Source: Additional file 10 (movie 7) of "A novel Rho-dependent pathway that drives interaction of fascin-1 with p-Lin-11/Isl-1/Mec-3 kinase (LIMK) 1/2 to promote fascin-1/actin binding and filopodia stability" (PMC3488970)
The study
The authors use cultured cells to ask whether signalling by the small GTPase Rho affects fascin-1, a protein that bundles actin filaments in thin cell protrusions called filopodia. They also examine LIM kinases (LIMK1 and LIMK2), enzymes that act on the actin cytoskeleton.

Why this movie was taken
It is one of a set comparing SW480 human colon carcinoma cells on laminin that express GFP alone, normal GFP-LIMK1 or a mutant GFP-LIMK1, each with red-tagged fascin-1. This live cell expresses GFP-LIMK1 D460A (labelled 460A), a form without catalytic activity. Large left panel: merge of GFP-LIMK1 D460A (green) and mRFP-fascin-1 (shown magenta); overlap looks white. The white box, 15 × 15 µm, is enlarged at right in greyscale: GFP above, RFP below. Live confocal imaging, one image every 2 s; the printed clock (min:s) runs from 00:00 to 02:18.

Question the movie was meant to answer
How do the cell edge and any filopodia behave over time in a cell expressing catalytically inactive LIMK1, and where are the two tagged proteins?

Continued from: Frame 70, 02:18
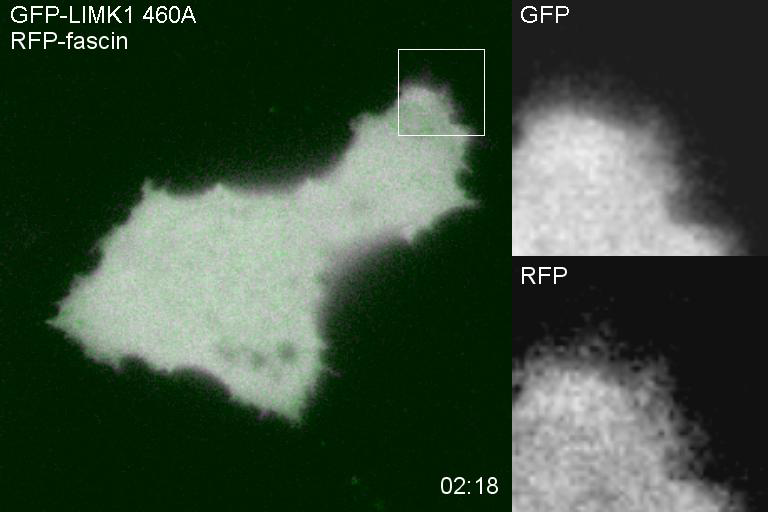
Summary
Fascin-1 bundles actin into filopodia, while assembly, disassembly and contraction shape the membrane around them. LIM kinases normally restrain the filament-severing protein cofilin, but this cell's added LIMK1 cannot phosphorylate it; endogenous LIMKs presumably remain. The cell body kept its outline and the cell's area stayed within about 1% for 2 min 18 s, and remodelling centred on the narrower lobe. The lobe tip's edge advanced and withdrew by 1–2 µm between pointed and blunt forms. It extended a spike at 0:28–0:30, blunted by 0:52, formed a filopodium of about 3 µm at 1:10 and broadened into two corners by 1:16. It lost its spike by 1:26, paused until about 1:46, built a new shoulder by 2:00 and a new spike by 2:10, then ended broad and diffuse at 2:18. A longer flank filopodium, sharp at 0:36–0:40, slid away from the tip and was gone from view by 1:14–1:16. Focus changes probably account for part of these appearances and disappearances.

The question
The movie answers this partly. The cell expressing inactive LIMK1 keeps a stable overall shape and a locally restless edge, and it still makes filopodia. Tip spikes last seconds to tens of seconds in view, whereas the opposite-shoulder spike (about 0:12–1:32) and a short one lower on the flank (about 0:32–1:50) each stayed visible for about 80 s. Both proteins fill the cytoplasm. Fascin-1 also outlines filopodia (0:36–0:50, 1:10, 2:10), where the LIMK1 mutant is faint or undetectable, so I see no sign that it concentrates there. Most fascin-1 is nevertheless cytoplasmic: even the flank shaft reaches only about a third to a half of the body's fascin-1 brightness. In the companion movies with GFP alone or normal LIMK1, the brightest edge fascin-1 about matches the body, and fascin-bright spikes are roughly four to five times denser along the edge. Those with normal LIMK1 barely change over two minutes, while those with GFP alone turn over visibly. This cell is thus unusual mainly in having few, dim spikes. With so few cells and unknown expression levels, that cannot be assigned to lost kinase activity.

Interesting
1. The lobe tip repeatedly alternates between filopodial and broad protrusion, building a flank-side corner at both 1:16 and 2:00. Actin regulators may compete at a primed margin. I am moderately sure of the alternation, but not that it is regular. Longer recordings with an Arp2/3 or formin inhibitor, plus a membrane marker, would test it.

2. Filopodia on both sides of the lobe move away from its tip. The flank filopodium slides about 2 µm along the margin between 0:36 and 1:10 as its exposed shaft shortens from about 5.5 to 3.5 µm. The opposite-shoulder spike sweeps its tip about 4.5 µm toward the main body before merging with the edge. Cell drift is too small to explain this, so rearward actin flow probably carries weakly attached bundles, as proposed for lateral filopodia elsewhere (PMC2910478). I am fairly sure of the movement, not of its cause. Fast z-stacks with labelled actin and an adhesion marker, with and without myosin inhibition, would test it.

3. The body's concave margins barely move while the lobe tip remodels, which suggests contractile arcs held between adhesions. I am confident of the stillness, but the cause is a guess. Myosin and paxillin imaging, then laser cutting or ROCK inhibition, should show whether the arcs relax.

